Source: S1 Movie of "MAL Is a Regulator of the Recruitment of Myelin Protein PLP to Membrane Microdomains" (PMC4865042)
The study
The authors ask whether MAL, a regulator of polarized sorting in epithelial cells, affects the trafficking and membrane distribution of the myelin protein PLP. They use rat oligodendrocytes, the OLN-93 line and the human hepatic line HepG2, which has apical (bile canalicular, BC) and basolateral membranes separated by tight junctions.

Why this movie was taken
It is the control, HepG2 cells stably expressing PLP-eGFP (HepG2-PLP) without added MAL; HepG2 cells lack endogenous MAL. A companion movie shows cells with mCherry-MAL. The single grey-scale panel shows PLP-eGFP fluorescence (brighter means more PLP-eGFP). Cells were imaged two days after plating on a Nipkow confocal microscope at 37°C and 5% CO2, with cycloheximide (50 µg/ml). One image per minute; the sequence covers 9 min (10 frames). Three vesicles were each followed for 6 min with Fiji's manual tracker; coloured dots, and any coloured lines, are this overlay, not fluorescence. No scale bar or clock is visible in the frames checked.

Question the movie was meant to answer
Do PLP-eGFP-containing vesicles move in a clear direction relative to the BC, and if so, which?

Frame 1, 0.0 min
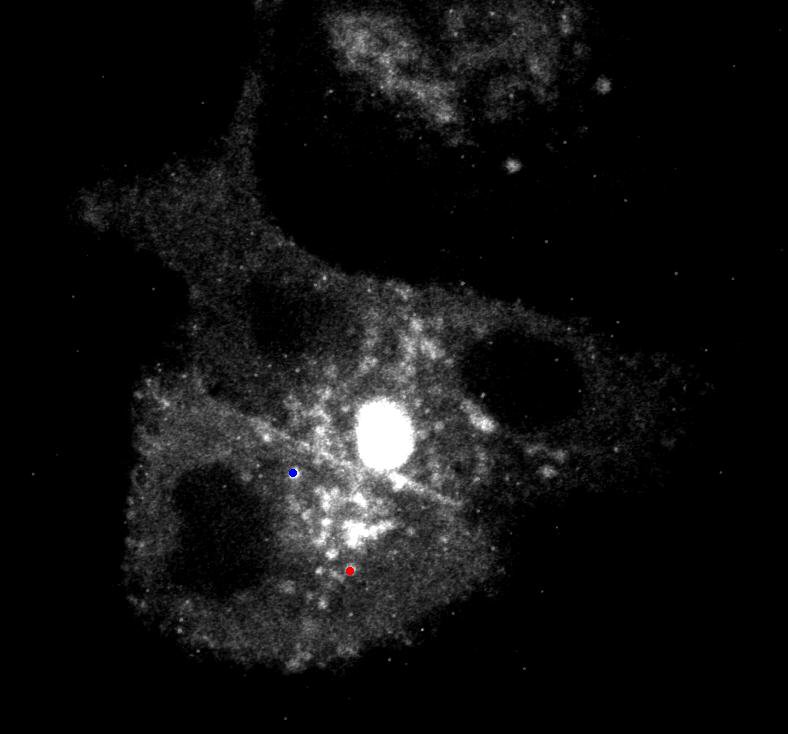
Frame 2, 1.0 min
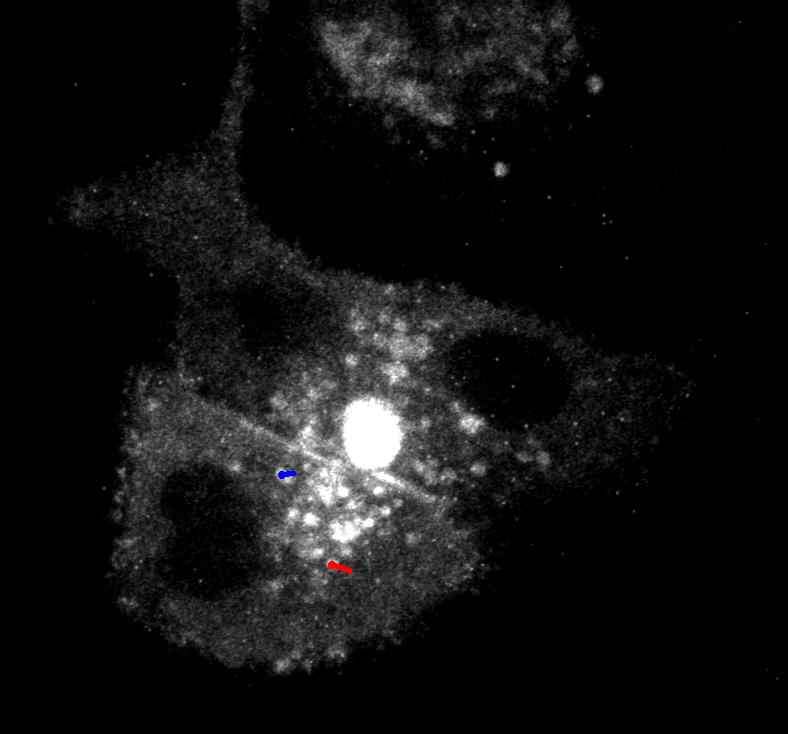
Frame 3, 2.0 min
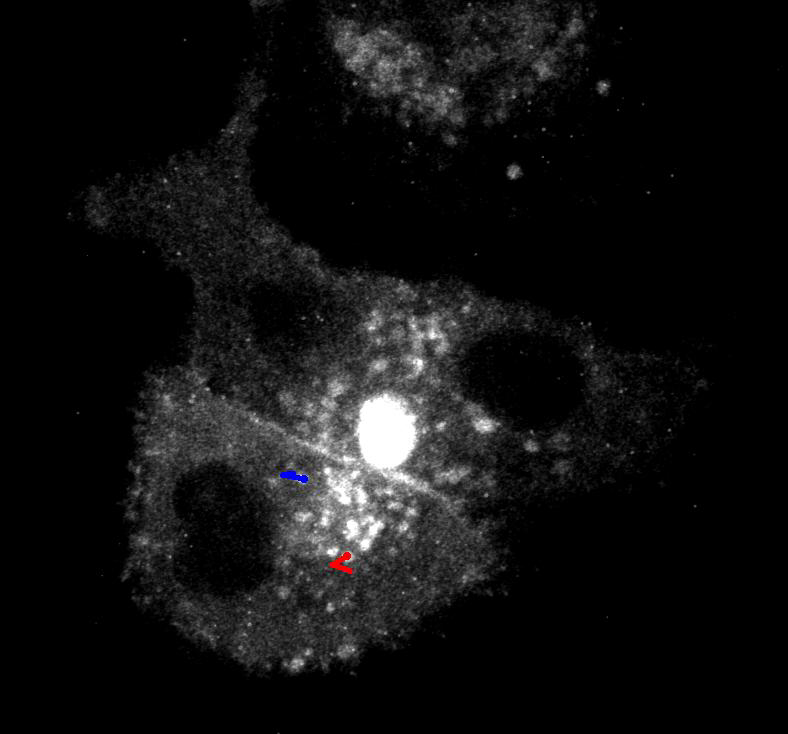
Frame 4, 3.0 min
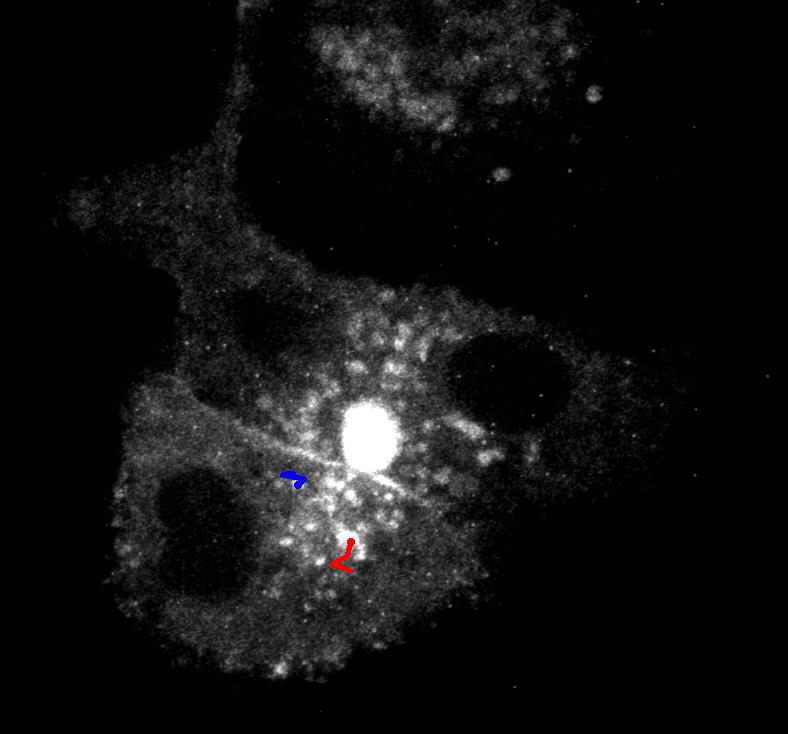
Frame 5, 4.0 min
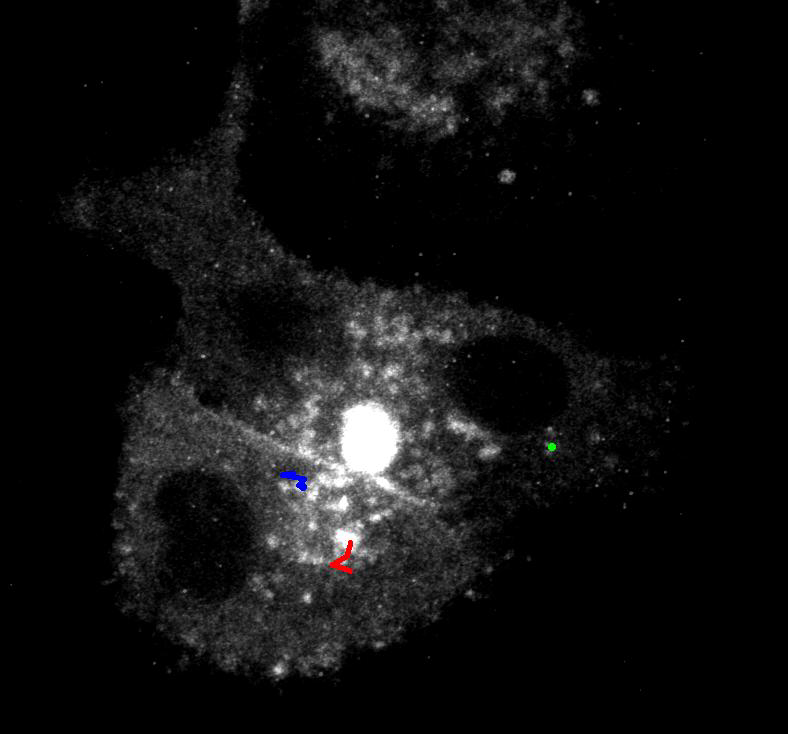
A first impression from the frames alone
The presumed BC lies on one side of the visible cell contact instead of interrupting it. Seen: the PLP-rich contact line runs almost straight past the lower edge of the oval and continues on both sides. No membrane is resolved between the two nuclei on the oval's side. Established: a canaliculus between two cells normally interrupts their lateral contact and is bounded by both cells. Inference: the lumen may belong mainly to the two upper cells, may bulge into one of them, or may be an intracellular apical lumen in a binucleate cell. This matters because the two lower-cell carriers would then be approaching a compartment that their own cell may touch only at its edge.

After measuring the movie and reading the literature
Bile pocket lies beside the cell boundary
In one pair of liver cells, the bright bile pocket lies wholly on one side of the visible boundary in all 10 images and touches it, just as the authors drew it; whether both cells share the pocket cannot be seen, but an ordinary shared pocket bulging into one cell is most likely.

What would decide the question, a z-stack with a tight-junction marker in this pair, does not exist. So the geometry can be checked, but who owns the lumen cannot.

In polarised HepG2 cells a bile canaliculus (BC) is normally a lumen shared by two neighbours, interrupting their contact. The first reader noticed that the bright BC here seems to sit beside the contact. The pixels agree, for one cell pair in one plane. In 10 of 10 registered frames, at four thresholds, none of the oval lies beyond the common contact line, and it stops 2-11 px short of it. With separate line fits one frame of ten, the last, gives 7.8%. The contact is bright on both sides in every frame, with a small step between the arms. No membrane is resolved between the upper nuclei: the best candidate scores 0.089 against 0.066 for plain cytoplasm and 0.21/0.33 for the known contact.

Beneath the oval, for about 40 px, the image falls smoothly from saturation. The contact could be intact there or replaced by the lower cell's apical face. A lumen can interrupt a contact and still bulge into one cell. Evidence for sharing is modest. Lower-cell brightness is 1.8-2.5 times higher opposite the oval than at its flanks, out to 120 px. But spots counted singly are only slightly enriched, 141 of 363 against about 116 expected, with some frames at expectation. The narrowing toward the contact, which I first read as a base, is no more than an ellipse's curve (all).

I therefore put an ordinary shared but eccentric canaliculus at about 60%, a straddling lumen seen in one plane or across a tilted contact at 20%, an upper-cell-owned or intracellular lumen at 12%, a lumen between two upper cells at 5% and a non-BC vacuole at 3%.

In the MAL movie, one other pair, the body straddles the contact. One pair per condition says nothing about MAL.

The paper already contains this. Fig 5A draws the same pair with the BC on the upper side of an unbroken contact and the upper body as one cell. The passages read do not discuss it. Fig 4A supports the identity of such bodies through MRP2 in another pair. The nearest outside paper, PMC3866089, shows spherical HepG2 lumens inherited by one daughter, which concerns division rather than position.

What remains is a measured number for a drawn detail, and a caution: for the two lower-cell tracks, 'towards the BC' is a direction and not proof of delivery into a shared lumen.

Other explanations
1. Tilted contact or single plane: the lumen straddles the contact at another height. For: one plane only; one upper nucleus is blurred and dim. Against: nothing direct. About 20%.
2. Upper-cell-owned or intracellular apical lumen in a binucleate cell. For: 0% beyond the line in 10/10 frames, no membrane resolved between the nuclei, shape a plain ellipse with no visible neck. Against: it abuts the contact; brighter lower cytoplasm opposite. About 12%.
3. Lumen between two upper cells with an unresolved shared membrane. For: two nuclei; candidate 0.089 against null 0.066. Against: real contact 0.21/0.33 in the same test; authors outline one cell. About 5%.
4. Not a BC (PLP-laden vacuole). For: no marker in this movie. Against: MRP2 match in another pair. About 3%.

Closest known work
PMC4865042 (source; opened): same cells and same geometry drawn in Fig 5A, not discussed.
PMC3866089 (opened), nearest outside paper: HepG2 and WIF-B9 form small spherical lumens between cells, and dividing HepG2 cells mostly pass the lumen to only one daughter. Same line and unequal share of a lumen; differs in concerning division, not the lumen's side in an interphase pair.
PMC8637150 (opened at passages): HepG2 in 3D Matrigel, central lumen, junction proteins at contacts; differs in culture, no eccentricity in the passages read.
PMC9930133 (opened at passages): bulkheads from opposing hepatocytes in closed BC; no one-sided lumen in the passages read.
PMC4582071 (opened at passages): review; BC formed jointly at contacts.
PMC8329733, PMC11607689, PMC10481669: not opened, abstracts only.
Left as new: only a measured number (0% beyond the line, one pair) for what Fig 5A already draws. No paper measuring lumen eccentricity in HepG2 pairs was found, within a title/abstract search.

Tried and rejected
- Tapered base as a sign of an opening on the contact: withdrawn, an ellipse fits.
- Vesicle centroid opposite the oval: downgraded, near the window centre; replaced by band brightness and spot counts, which are strong and weak respectively.
- Hidden membrane between the upper nuclei: not found; the same test finds the known contact.
- One-sidedness as a threshold effect: rejected at four thresholds; glare would enlarge the oval toward the line.
- Drift: removed by registering on the oval. Phase correlation was used only for the first look.
- Right arm beyond x about 440: the trace leaves the contact, so those points were discarded as outliers.
- Ten searches for one-sided or intracellular HepG2 lumens: no direct match.

